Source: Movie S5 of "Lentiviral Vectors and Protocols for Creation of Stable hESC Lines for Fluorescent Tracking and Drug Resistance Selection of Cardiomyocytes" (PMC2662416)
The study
The authors engineer human embryonic stem cells (H9 line) with lentiviral vectors carrying fluorescent and drug-resistance genes, select cardiomyocytes from them with puromycin (resistance driven by the αMHC promoter), and test the electrical activity, gene expression and force generation of the selected cells.

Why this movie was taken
It is raw data for traction force microscopy. Selected cardiomyocytes, about day 50 of differentiation, were dispersed and plated singly on a soft polyacrylamide gel (4 kPa) containing fluorescent beads, and paced electrically at 0.5 Hz (0.8 ms pulses, 50 V). The single grey panel shows the fluorescent beads (bright dots) at the gel surface; the cell itself is not labelled. The red marks on a regular grid are computed displacement vectors from an optical flow algorithm, drawn 20 times enlarged according to the related supplementary figure. Images were acquired every 15 ms; the playback interval is not stated, and no clock or scale bar is seen in the frames supplied.

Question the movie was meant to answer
Does the gel surface deform over time, and if so where, in which direction, by how much and with what time course?

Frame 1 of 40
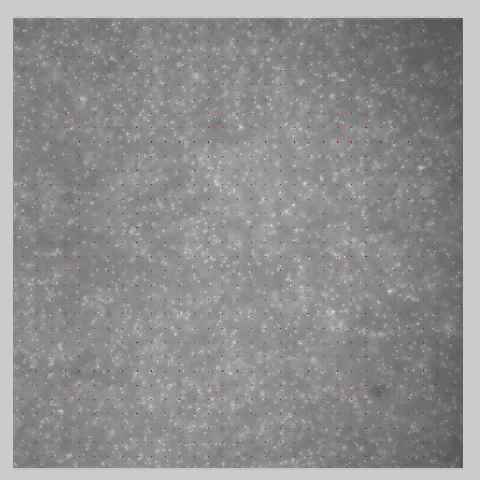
A single cardiomyocyte derived from human embryonic stem cells sits unlabelled on a soft 4 kPa gel. That is close to the low-kilopascal range reported for embryonic heart and softer than the roughly 10 kPa of adult heart (PMC5807060). The gel acts as its force sensor. In cardiomyocytes generally, a pacing pulse depolarises the membrane, L-type channels admit calcium, and the sarcoplasmic reticulum adds more, to an extent that varies in immature stem-cell-derived cells. Calcium binding to troponin lets myosin pull on actin, and the sarcomeres shorten. Integrin adhesions pass that pull to the gel, so embedded beads should be drawn inward beneath the cell's ends, then spring back as calcium is cleared and cross-bridges detach. Pacing at 0.5 Hz allows one twitch every 2 s, so the experiment tests whether the puromycin-selected cell produces force that rises and falls like a heartbeat.

At this moment the gel shows no measurable deformation: every displacement vector is collapsed to a point across the whole bead field, even at 20-fold enlargement. The cell is therefore probably relaxed between beats. However, if this frame is the reference for the optical flow, zero displacement is built in, and any steady resting tension the cell exerts would be invisible. Nothing in the beads yet reveals where the cell lies or how it is oriented.

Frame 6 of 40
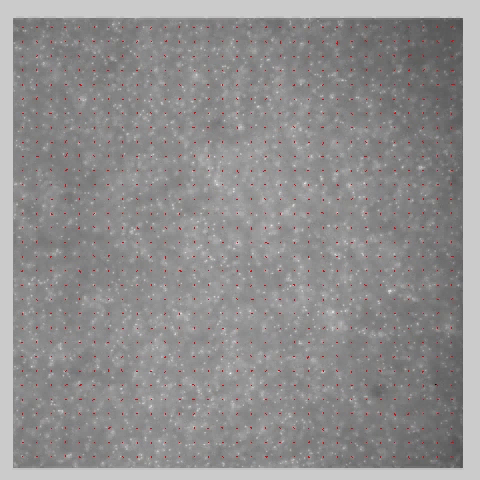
The cardiomyocyte has still not delivered a detectable twitch to the gel, so it is probably in diastole, with too little calcium on troponin for many cross-bridges to pull. Short displacement marks now cover the field. They become clearer over the first few frames and then level off, but they mostly disagree with their neighbours and are no longer in any one region. A contracting cell should instead produce neighbouring vectors that agree and converge on it. This scatter is best read as the tracking noise floor, tiny once the 20-fold enlargement is removed, and a very weak pull could hide within it.

Its abrupt appearance after a blank first frame makes it likely that frame 1 is the zero reference, so steady resting tension stays invisible. If frames are consecutive, only about 75 ms has passed within a 2 s pacing cycle. The quiet could therefore precede the stimulus or include the delay between excitation and force; no pulse is marked to decide.

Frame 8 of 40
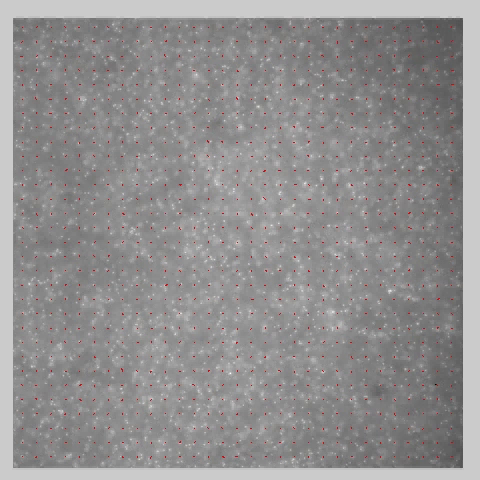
The cardiomyocyte still passes no detectable twitch to the gel, so its myofilaments are probably still at diastolic tension. The displacement marks remain about as short as before. Many flicker in length, yet those that persist mostly keep their direction, as a fixed local error carried over from the reference frame would make them do. Polyacrylamide is nearly elastic, so a sustained pull would instead hold whole neighbourhoods of beads displaced in the same direction. The few slightly longer marks near the middle of the field neither agree with one another nor converge on a common site, and they are no larger than marks elsewhere. They cannot be taken as the start of contraction.

If the movie shows every acquired image, this interval adds only about 30 ms. That is short enough to fall within the rest between paced beats, or within the lag while calcium rises and cross-bridges begin to attach, so the quiet says nothing yet about whether the cell can generate force.

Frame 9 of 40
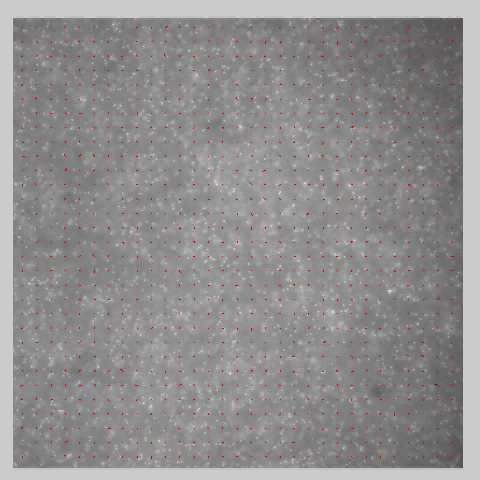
The cardiomyocyte still transmits no detectable twitch, and the gel under it remains at its resting shape within the tracking noise. The displacement marks are as short as before. Some appear and others fade, but most that remain keep their direction, including one slightly longer mark near the middle of the field, while their neighbours point other ways. Polyacrylamide is a continuous elastic sheet, so a pull through an adhesion should drag surrounding gel too, with displacement fading gradually with distance. Isolated persistent marks are therefore more likely local tracking biases, probably noise carried over from the reference frame, than adhesions tightening.

The cell is probably still in diastole, or its force is still too small to register. One more frame, about 15 ms if none were skipped, is a tiny part of the 2 s pacing cycle.

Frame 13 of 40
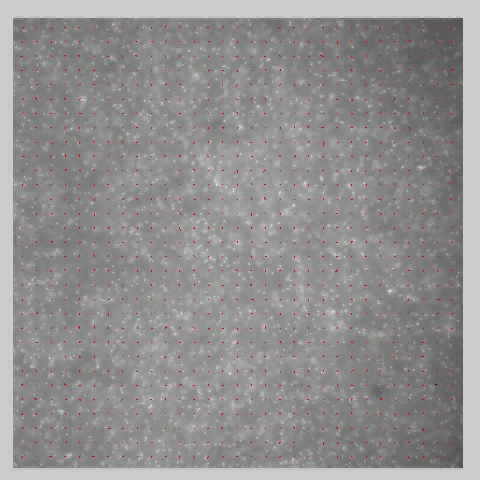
The cardiomyocyte still transmits no detectable twitch, and the gel stays at its reference shape within the tracking noise. The displacement marks remain short and unrelated to their neighbours, with no patch where they lengthen together or point toward a common site. The longer mark near the middle of the field kept its direction for several frames but has now shrunk, without the gel around it ever moving along. That weakens the idea of one adhesion tightening and fits a local tracking error.

If every acquired image is shown, about 180 ms has passed since the first frame. The lag from excitation to force in cardiomyocytes is usually tens of milliseconds, so it is unlikely to explain the whole quiet period. More probably the cell is resting between paced beats, with calcium low and few cross-bridges attached, and any pulse has arrived only recently or is still to come. A cell too weak to register, or one that failed to respond, remains possible.

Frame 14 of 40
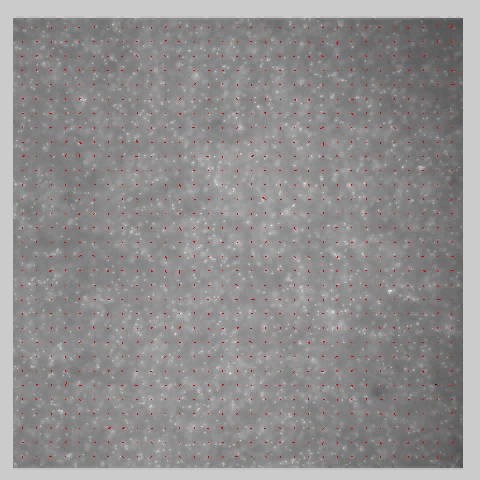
The cardiomyocyte still delivers no detectable twitch, and the gel stays at its reference shape within the tracking noise. The solitary mark near the middle of the field has lengthened again, but the gel around it has not followed: its immediate neighbours remain short and point in unrelated directions. Its shrinking in the previous frame was therefore flicker, not the release of a pull. Coming and going at one site, without any spread into the surrounding elastic sheet, fits a bead pattern that the optical flow tracks poorly better than an adhesion loaded by sarcomeres.

The cell is probably still in diastole, with few cross-bridges attached. One more frame, about 15 ms if none were skipped, cannot separate rest between paced beats from the first moments after a stimulus, when force would still be too small to register.

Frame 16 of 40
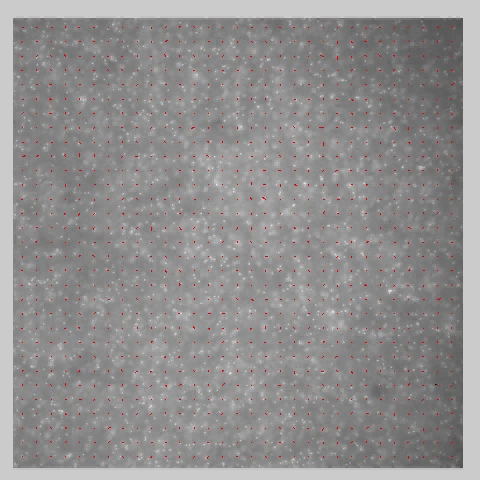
The cardiomyocyte still transmits no clear twitch, so it is probably in diastole or at most beginning to build force. Between these frames one mark to the side of the field's centre became the longest in the area for a single frame and then collapsed, while the gel around it stayed put. A contraction that reached the gel through an adhesion would drag neighbouring beads and would not normally vanish in about 15 ms, so this was a tracking error.

The persistent mark near the middle deserves more caution. An adjacent mark now lies along a similar line, and a few others close by are slightly longer, as early cross-bridge force might produce. But those others point in different directions and none exceeds the flicker seen elsewhere. If this is the onset of a twitch, the patch should grow and align over the next few frames; if it is noise, the agreement should dissolve.

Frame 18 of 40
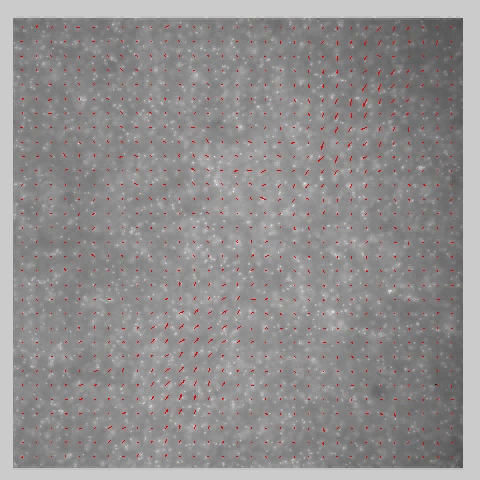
The cardiomyocyte has begun to contract and is pulling the gel inward from two ends. The onset is already present at frame 17: single marks there look like flicker, but averaged over two broad patches on opposite sides of the field centre they lean toward each other, at roughly a tenth of the displacement that would be expected of a strong pull. By frame 18 the same patches hold plainly lengthened neighbouring vectors along one shared diagonal, about four times stronger, while gel on the axis between them barely moves. This is the pattern of a contractile dipole: shortening sarcomeres probably load adhesions concentrated near the two ends of an elongated cell, and the opposing pulls largely cancel in between. The cell's long axis therefore probably lies along that diagonal. On one flank of the cell's middle, gel also begins to move weakly outward, away from the axis.

With the enlargement removed, neither end has moved more than about 0.15% of the distance between the two patches, so this is early force. If frames are consecutive, it emerged over about 30 ms, as expected when calcium recruits cross-bridges throughout a cell almost together; the pacing pulse probably came shortly before. The persistent mark near the middle, considered earlier as a possible onset, was not where the twitch emerged.

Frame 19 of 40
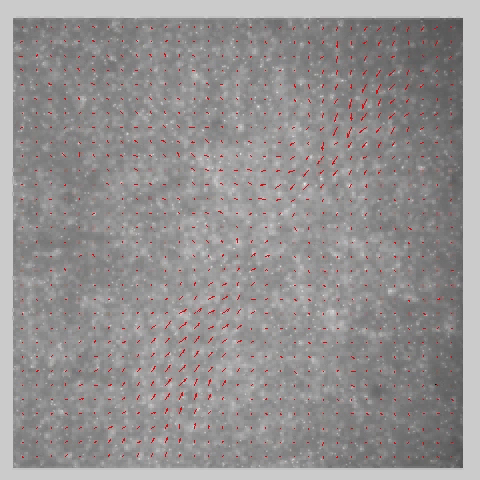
The cardiomyocyte is still building force, and both ends are pulling harder on the gel. The two opposing patches keep their shared diagonal, their longest vectors are roughly a third longer and their average pull is up by more than half. More of the surrounding gel has joined in, both toward the cell's middle and outward beyond the original patches. Growth with an unchanged direction is what tracking noise failed to show earlier, so this confirms the twitch onset. The gradual spread fits an elastic sheet dragged by loaded adhesions and need not mean that new adhesions have engaged.

The ends strengthen together, as expected when one set of shortening myofibrils pulls on both and the forces on the gel must nearly balance. Underneath, calcium is probably keeping thin filaments switched on while cross-bridges continue to attach. Even so, neither end has moved more than about 0.2% of the distance between them. The beads look smeared here from video compression, so their blur should not be read as gel motion.

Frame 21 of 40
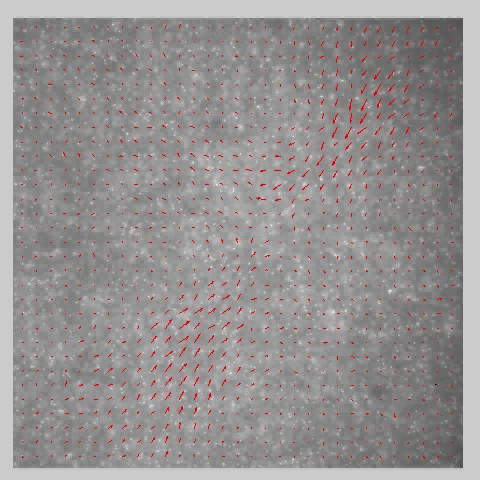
The cardiomyocyte is still contracting, but force is now rising more slowly as the twitch probably nears its peak. Both ends pull a little harder than before, with most of the visible gain by frame 20 and only slight change by frame 21. Such slowing is expected as cross-bridge attachment and detachment approach balance and the stretched gel resists further shortening; calcium may already be falling, but the beads cannot show this.

The two patches keep their positions and opposing directions, so the same adhesions probably still carry the load, with no sign of slipping. Beside the cell's middle, gel on both flanks moves away from the pulling axis, and has strengthened in step with the ends. The motion is more than twice as strong on one flank, and even there well below that at the ends. Gel squeezed along one axis should bulge sideways on both flanks, so this is the likeliest cause; a cell pulling on a side adhesion should drag gel inward instead. Why one flank moves more is unclear.

If frames are consecutive, about 75 ms has passed since the last quiet frame, frame 16, and neither end has moved more than about 0.25% of the distance between them.

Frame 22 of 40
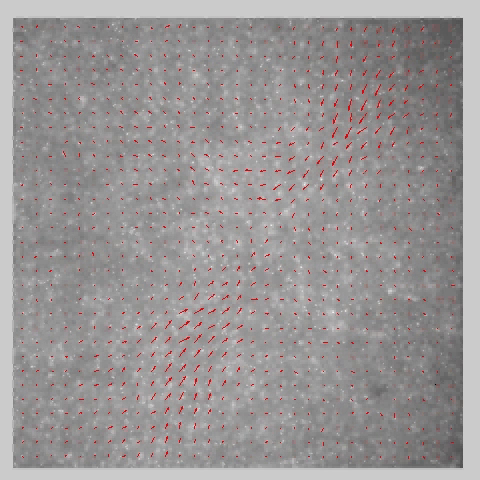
The cardiomyocyte is holding close to peak force, with no further gain in its pull on the gel at either end. The longest vectors in both patches keep nearly the same length and direction, so cross-bridge attachment and detachment are probably almost balanced and the same adhesions still carry the load. Some marks at the outer edge of one patch look shorter, but several there are partly erased by video compression, so this is not yet evidence of relaxation.

The weak outward marks beside the cell's middle persist on both flanks, stronger on the same one, which supports real gel motion over noise. Sideways bulging explains their direction but not their inequality.

If frames are consecutive, displacement has changed little for about 30 ms after most of it rose in roughly 45 ms. Relaxation should show as both patches shortening together, without changing direction.

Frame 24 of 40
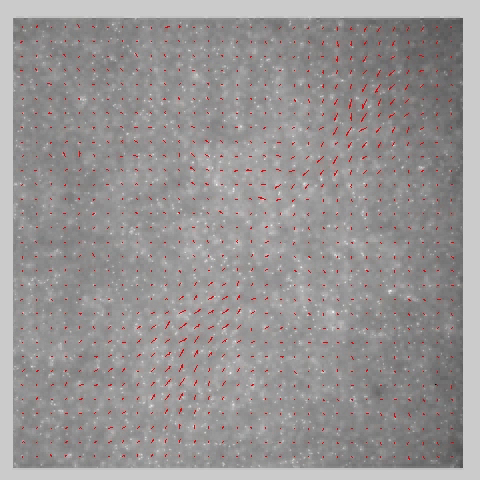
The cardiomyocyte has begun to relax, and the stretched gel is recoiling at both ends. At frame 23 about nine tenths of the peak pull remained. By frame 24 the vectors in both patches are clearly shorter, at roughly 80% of peak at one end and 70% at the other, and the outer fringes have shrunk, while the directions stay the same. This is the pattern expected if cross-bridge detachment now outpaces attachment along the whole cell. One end is slightly ahead, by less than a frame, but if one adhesion had slipped, its end should have changed abruptly and its pulling site might have shifted; neither is seen.

Underneath, SERCA and the sodium-calcium exchanger are probably lowering calcium so that thin filaments switch off, though the beads cannot show this. The weak outward marks beside the cell's middle are fading too, which supports their link to the twitch.

If frames are consecutive, relaxation becomes clear about 105 to 120 ms after the last quiet frame, frame 16. Much of the peak displacement remains, and the early decline is slower than the initial rise.

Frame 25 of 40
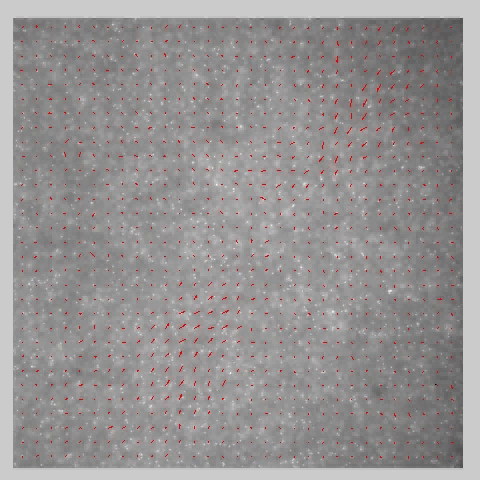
The cardiomyocyte keeps relaxing, and the gel recoils further at both ends. The vectors in both patches shorten by about a quarter in this single frame, leaving a little over half the peak pull, and the coordinated motion retreats from their outer fringes, where many marks are back at noise level. The longest vectors remain in the cores of the patches and still point along the same axis, so the cell is letting go gradually while the same adhesions probably keep their grip.

Polyacrylamide recoils almost immediately when unloaded, so the pace of this return probably reflects the cell: how fast calcium leaves troponin and cross-bridges detach. The recoiling gel also pulls the cell back toward its resting length, which may help detachment along.

The weak outward marks beside the cell's middle still agree with their neighbours and are fading in proportion to the ends, so that part of the gel has not fully settled. Residual tension is clear at both ends; the twitch is not over.

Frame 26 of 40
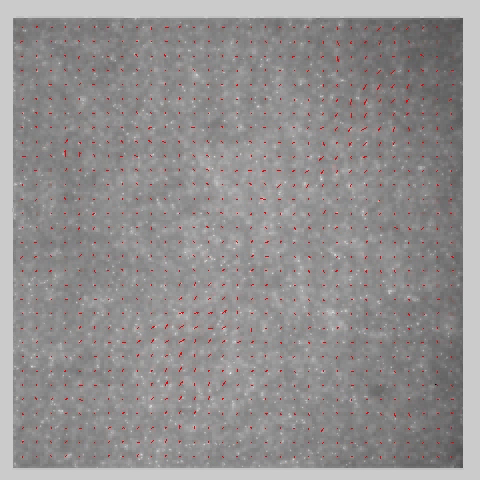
The cardiomyocyte is still relaxing, and both ends now hold the gel with roughly two fifths of their peak pull. The vectors in both patches shorten again, by about a third in this frame, and coordinated motion has shrunk to the patch cores. What remains still points inward along the same axis. Small changes of angle at this length are probably drawing and tracking error, not a shift in pulling direction.

The two ends decline together, one slightly ahead, which fits falling activation throughout one contractile unit better than adhesions letting go. If frames are consecutive, about 45 ms of decline since frame 23 has removed only half of the peak displacement, whereas most of it was built in roughly 45 ms, so relaxation is slower than contraction. In cardiomyocytes generally, calcium removal and cross-bridge detachment limit this phase; the beads cannot say which dominates here.

The weak outward marks beside the cell's middle have faded in step, still leaning the same way but hard to see singly.

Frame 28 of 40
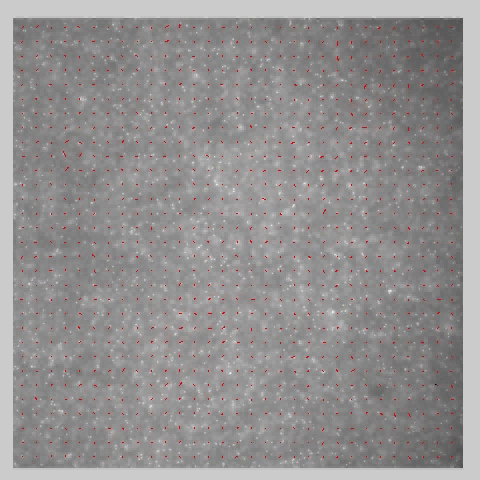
The cardiomyocyte has let go of most of its twitch force, and the gel is returning toward its pre-twitch shape at both ends. At frame 27 the patch cores still hold short, agreeing vectors pointing inward, at about a quarter of peak. By frame 28 single marks are mostly no longer than the flicker elsewhere, but averaged over each patch they still lean inward at about a fifth of peak at one end and a seventh at the other. Most cross-bridges that powered the twitch have probably detached as calcium left troponin, and the fall is now slowing into a tail.

The steady return argues against lasting slip of the adhesions or permanent gel deformation. It means force is approaching its diastolic level, not that the cell is tension-free, because steady resting tension is subtracted with the reference frame.

If frames are consecutive, the twitch has lasted about 180 ms so far, and roughly 110 ms separates half-rise from half-fall. That leaves most of the 2 s pacing cycle for rest.

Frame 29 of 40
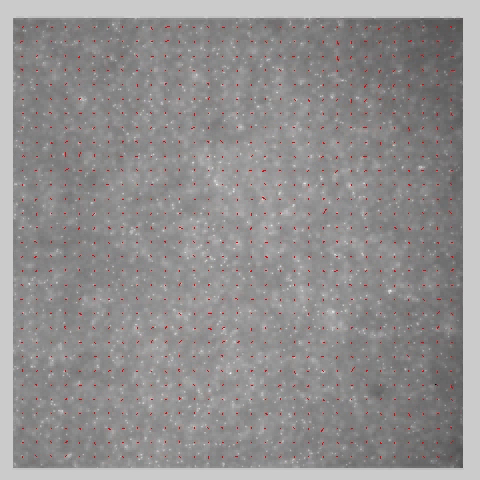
The cardiomyocyte is in the tail of its twitch, still holding the gel with a little over a tenth of its peak pull. Single marks can hardly be told from flicker, but averaged over each patch they still lean inward along the pulling axis, at about 14% of peak at one end and 8% at the other, less than one frame earlier. This is probably the last tension as remaining cross-bridges detach.

A solitary mark near the middle of the field is slightly longer again, while its neighbours stay short and disagree, much like the isolated marks seen before the twitch, so it is not a new pull.

The cell is probably entering diastole, with calcium low enough to keep most thin filaments off. The fading tail suggests that force ends gradually, without an abrupt release. Any steady resting tension remains hidden by the reference frame.

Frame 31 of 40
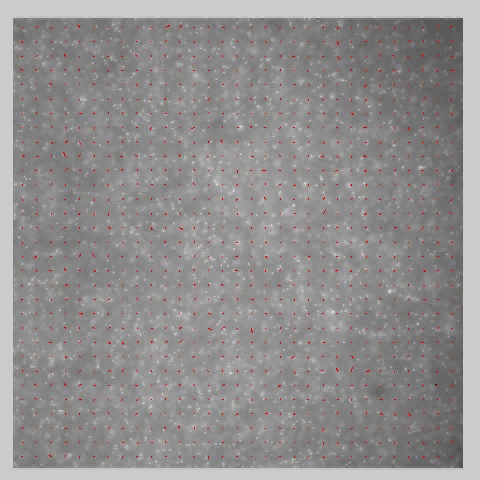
The cardiomyocyte is now probably in diastole, and the gel has nearly returned to its reference shape. Single marks at both ends look like the flicker seen before the twitch. Averaged over each patch, an inward lean of only about 5% of peak is left, at the edge of what can be detected. Few cross-bridges can still be holding tension above the resting level, and calcium is probably low enough to keep most thin filaments off.

A few adjacent marks to one side lengthen slightly in the latest frame, but they point in different directions and appear only there, so they do not show a second contraction.

The return of both ends almost to baseline supports elastic recoil with adhesions that kept their grip. If frames are consecutive, about 225 ms has passed since the last quiet frame before the twitch, frame 16, so at 0.5 Hz the next paced beat should still be well over a second away.

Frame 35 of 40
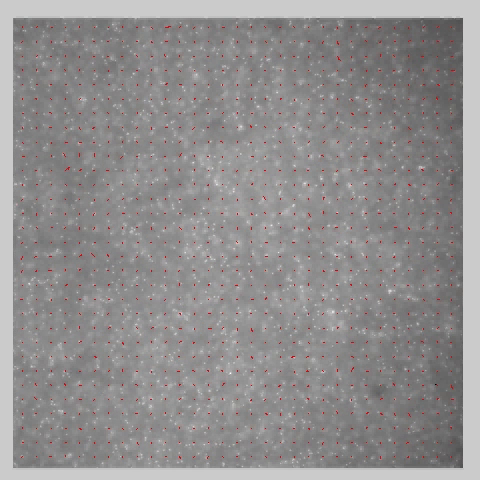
The cardiomyocyte stays at rest, with no second contraction or delayed after-pull. A trace of inward lean, about 5% of the peak, may linger at one former pulling site to frame 34 and is gone from the averaged marks by frame 35, so the last of the twitch fades gradually. At both sites single marks are short and mostly disagree with their neighbours. A mark near the middle lengthens briefly and shrinks again while the gel around it stays put, as isolated marks did before the twitch.

This flat baseline suggests that calcium remains too low to re-engage many cross-bridges. It also shows no clear creep or drift of the gel, so the earlier inward displacement was a reversible response to the cell's pull. A small calcium leak or weak residual tension could still hide in the noise.

If frames are consecutive, this adds about 60 ms, bringing the time since the last quiet frame before the twitch to roughly 285 ms. Rest is expected here under 0.5 Hz pacing.

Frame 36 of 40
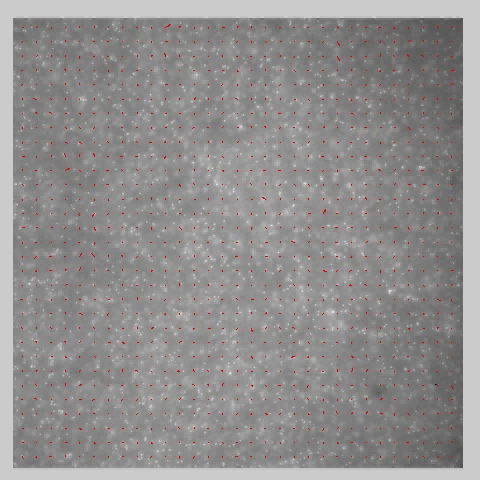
The cardiomyocyte remains at rest, and the gel keeps its reference shape within the tracking noise. At both former pulling sites the displacement marks stay short; most that persist keep the directions of the previous frame, but neighbours do not share them, as expected of fixed local tracking error. One mark to the side of the field's centre is longer in this frame, but its neighbours do not follow, so it is not an adhesion taking up load. The mark near the middle still comes and goes without moving the surrounding gel.

Calcium is therefore probably still too low to re-engage many cross-bridges, although the beads cannot show calcium and a very weak pull would be lost in the flicker. If frames are consecutive, one more 15 ms step brings the time since the last quiet frame before the twitch to about 300 ms, a small part of the 2 s pacing cycle. Continued quiet fits a cell waiting for its next stimulus, with no sign of an extra beat.

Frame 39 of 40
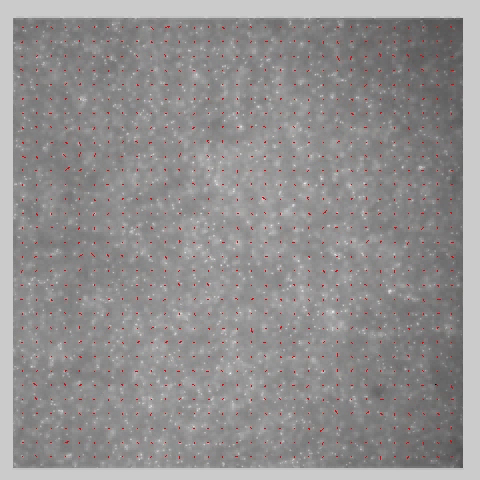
The cardiomyocyte stays in diastole, and the gel under it keeps its reference shape within the tracking noise. At both former pulling sites the marks remain short and uncoordinated, so there is no after-contraction large enough to detect. The longer mark to the side of the field's centre keeps much the same direction throughout, but its neighbours never join it. A real pull should drag the surrounding elastic sheet, so this is probably a fixed local tracking bias.

If frames are consecutive, about 345 ms has passed since the last quiet frame before the twitch, and the movie so far spans about 570 ms, under a third of the 2 s pacing cycle. It therefore shows one complete, reversible twitch with opposed pulls at two ends. It cannot show whether the cell follows every stimulus or repeats the same force, and the resting calcium level remains an inference.

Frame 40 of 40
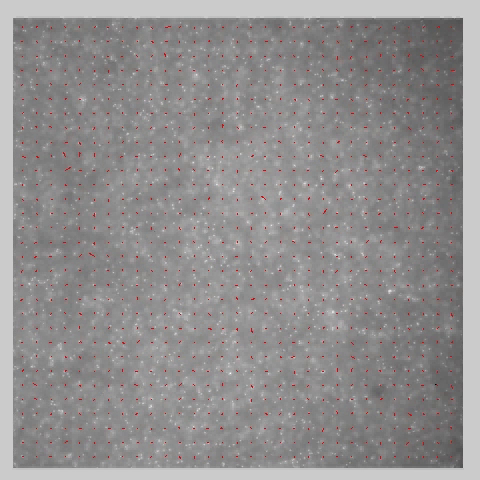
The cardiomyocyte ends the movie at rest, with no new pull on the gel at either former pulling site. Displacement marks there stay short and most still disagree with their neighbours. The solitary mark near the middle lengthens slightly again without moving the surrounding gel, so it remains a probable tracking bias. Calcium is probably still low enough to leave few cross-bridges attached.

If frames are consecutive, the gel has stayed near its reference shape for about 135 ms since frame 31. The twitch therefore left no clear lasting deformation, as expected if the gel behaved elastically and the adhesions kept their grip. At its peak neither end moved more than about 0.25% of the distance between the two pulling sites; converting that into force would need the image scale as well as the gel stiffness. The movie ends about 585 ms after its first frame, too early to test the next paced beat.

